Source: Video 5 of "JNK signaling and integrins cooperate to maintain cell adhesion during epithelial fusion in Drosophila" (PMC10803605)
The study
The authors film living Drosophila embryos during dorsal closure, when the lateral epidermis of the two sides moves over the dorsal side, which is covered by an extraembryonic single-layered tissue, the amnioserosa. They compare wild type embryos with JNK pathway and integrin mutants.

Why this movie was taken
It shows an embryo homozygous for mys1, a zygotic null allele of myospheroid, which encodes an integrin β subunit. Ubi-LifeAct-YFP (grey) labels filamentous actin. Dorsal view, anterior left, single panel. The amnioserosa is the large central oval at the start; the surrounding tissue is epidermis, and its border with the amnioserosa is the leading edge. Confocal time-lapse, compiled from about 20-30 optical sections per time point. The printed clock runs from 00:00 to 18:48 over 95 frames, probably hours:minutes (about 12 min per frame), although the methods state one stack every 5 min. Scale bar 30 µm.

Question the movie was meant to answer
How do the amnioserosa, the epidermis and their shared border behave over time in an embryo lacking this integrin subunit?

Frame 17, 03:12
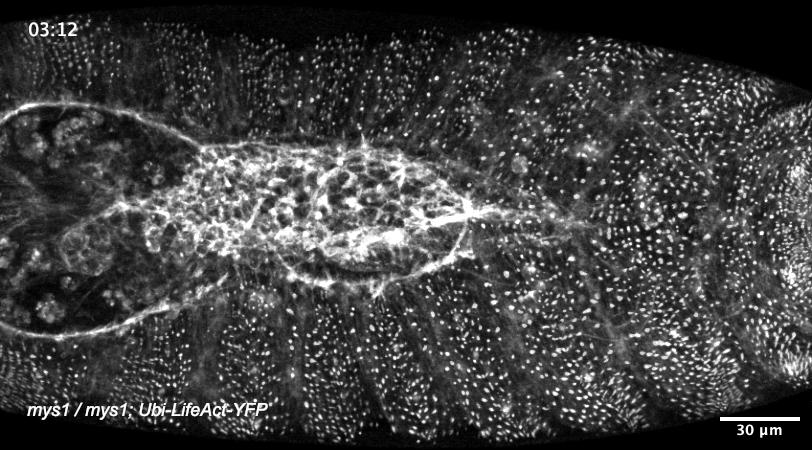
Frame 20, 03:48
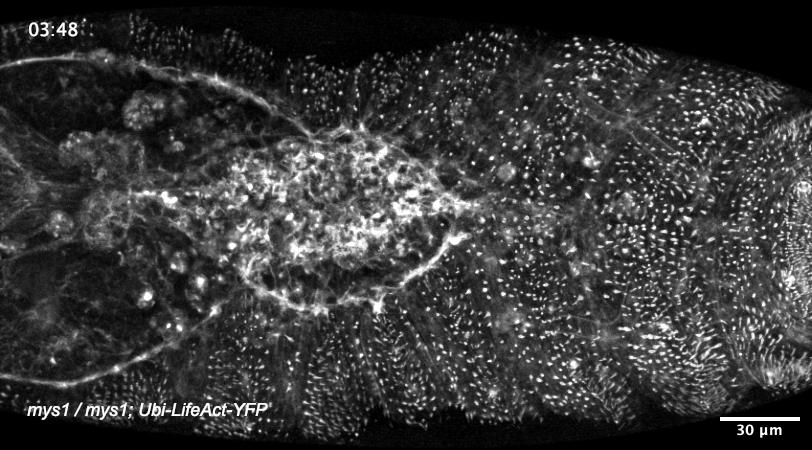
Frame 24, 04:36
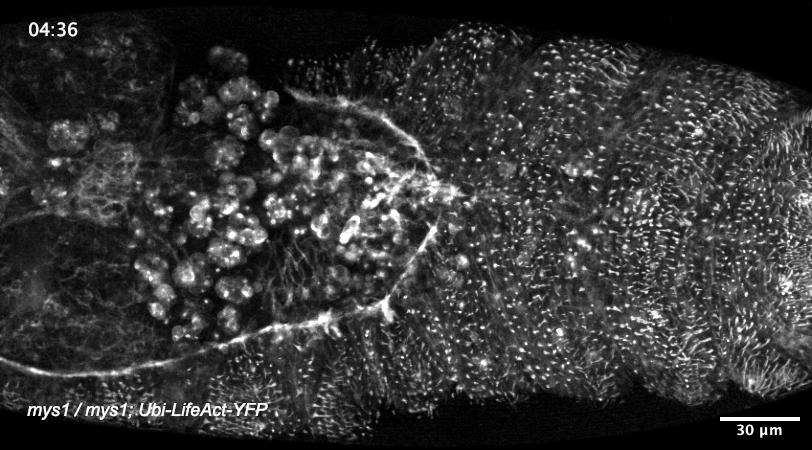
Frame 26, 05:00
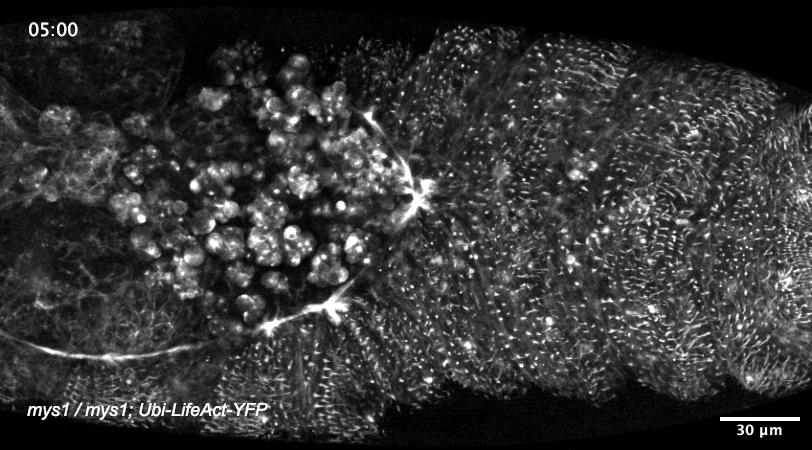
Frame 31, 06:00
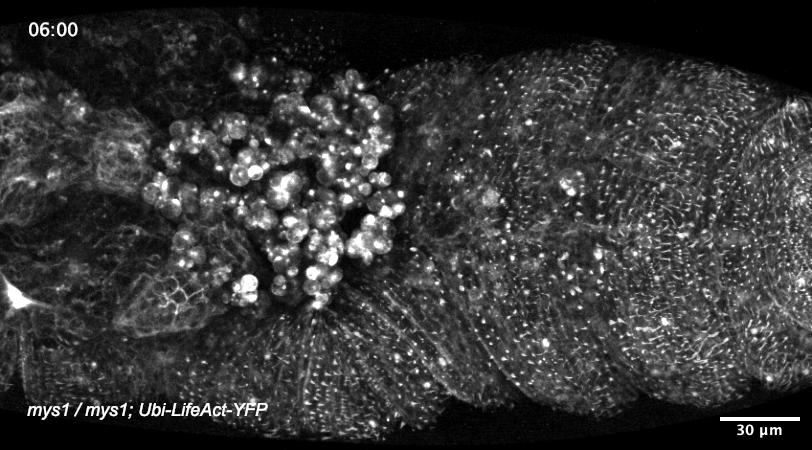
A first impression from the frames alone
The unloaded leading-edge cable survives for about two hours, then condenses into star-shaped F-actin nodes. Frames: the cable stays thin, smooth and continuous along detached margins until 04:36. Tufts then appear, stretches between them fade, and by 05:12-06:00 the F-actin sits in a few stars with epidermis fanning toward them. Inference: the cable may not need the amnioserosa for upkeep but may need opposing tension or a distributed anchor to stay uniform. Without that, a contractile line could break into contracted asters, as actomyosin gels can. This is an in vivo look at what a supracellular cable does with one partner tissue removed.

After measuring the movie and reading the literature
Freed tissue edge snaps, gathering into actin stars
In three of five mutant fly embryos whose skin edge tore from the neighbouring tissue, the rope of actin along the freed edge gathered into bright star-shaped knots with the skin fanning towards them; in the main movie, which lacks an integrin, it lasted about two hours, broke and shortened first.

What decides the cause could not be run: no movie here has a myosin marker, Rho-kinase block, laser cut or ablated wild type. What follows is mostly about what is seen.

During dorsal closure the epidermal margin carries a supracellular actin cable. In this integrin mutant the amnioserosa lets go. The first reader proposed that the freed cable survives about two hours and then condenses into stars. That core holds in this embryo. The anterior cable, exposed by 02:24, is still smooth at 04:48-05:00; the flank, freed by 03:12, is still a line at 05:12. Then the anterior piece shortens from 48 µm to a 10 µm star with an 18 µm tail in one frame, and two flank nodes 30 µm apart become one. On the flank a gap appears one frame before shortening. The epidermis turns towards the node (radial index 0.63-0.74 at frames 29-33, noisy and at most 0.53 before), although at frames 32-33 this cannot be told from plain vertical alignment.

Corrections: flank tufts mark the later nodes from 03:12; flank stars do not last, and a bright rod parts from the fan apex at 05:48; the margin itself is gathered, so an aster by flow is not shown; and 'unloaded' is not shown, since the sheet retracts and strands span the gap.

Stars with a fan occur in 3 of 5 mutant embryos: this one, mys1 Video11 and hep1 Video3. They are missing in mys1 Video9 and hep1 Video4 and in the one wild type, which never detaches. Measured again, the upper Video11 piece shortens from 26 to 15-16 µm, but the lower one stays at 63-67 µm until it splits and disappears, and Video3 is too noisy. The behaviour is neither universal nor integrin-specific.

I favour a still contractile cable that ruptures and shortens (about 55%). Passive bunching by recoil is the main rival. Strips of edge tissue may also come off: the source's Fig. 3D shows free Coracle strands in another genotype.

The source says the mys1 cable is 'sustained', yet its Fig. 1E last panel shows the stars and Supplementary Fig. 4B the shortened Video11 piece, without comment. Tears, discontinuous cables and bunched edge cells are known in septate-junction mutants, and uneven cables in zasp52; apc2 embryos. What remains new is the time course of break-up, in few embryos.

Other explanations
(a) Epidermal recoil and bunching pile the cable up passively. For: whole-sheet retraction, Video11 lower piece not shortening, bunched leading-edge cells in septate-junction mutants. Against: tapered pieces with free ends shorten along their axis (f26-31). About 25% as sole cause; likely contributes.
(b) Curled or folded margin, or rounding/dying edge cells or a torn strip of edge cells, seen end-on. For: cell-like apex spots f29-33; source Fig. 3D shows Coracle-positive strands hanging free along a detached margin in a UAS-Puc embryo, so strips of edge can come off. Against: continuity of the star with the cable. About 13%.
(c) Amnioserosa remnant pulls on or adds to the knots. For: strands f22-25. Against: stars and fans outlast the sheet. About 5%.
(d) Imaging artefact: about 2%.

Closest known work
Nearest: PMC10803605 (source, opened): same embryos; persistence of the freed mys1 cable reported, stars visible in Fig. 1E but not described. New here: the timing, breakage, shortening and loss.
PMC9553006 (opened): septate-junction mutants; epidermis tears from the amnioserosa, cable discontinuous, edge cells bunch. Same: detachment, discontinuity, bunching. Differs: in the passages read the cable was analysed fixed, and no freed cable was followed.
PMC10112930 (opened): zasp52; apc2 embryos with uneven F-actin cable and deformed edge read as uneven tension; amnioserosa still attached.
PMC5783953 (abstract only): theory of contractile collapse and coalescence.
Ducuing and Vincent 2016: known only as cited in these papers.

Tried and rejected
Margin trace: left the margin at f27 and peak counts include corpses; not used for node spacing or after f26. Integrated signal as a conservation test: rejected, up to 40% saturated pixels. Radial index: noisy before f29, equals vertical alignment at f32-33. Replicate threshold lengths: useful in Video11; in Video3 dominated by the amnioserosa or non-monotonic. Segment-border coincidence: only two tufts, not testable. Five-movie limit: Videos 2, 6, 7, 8, 10 not opened.

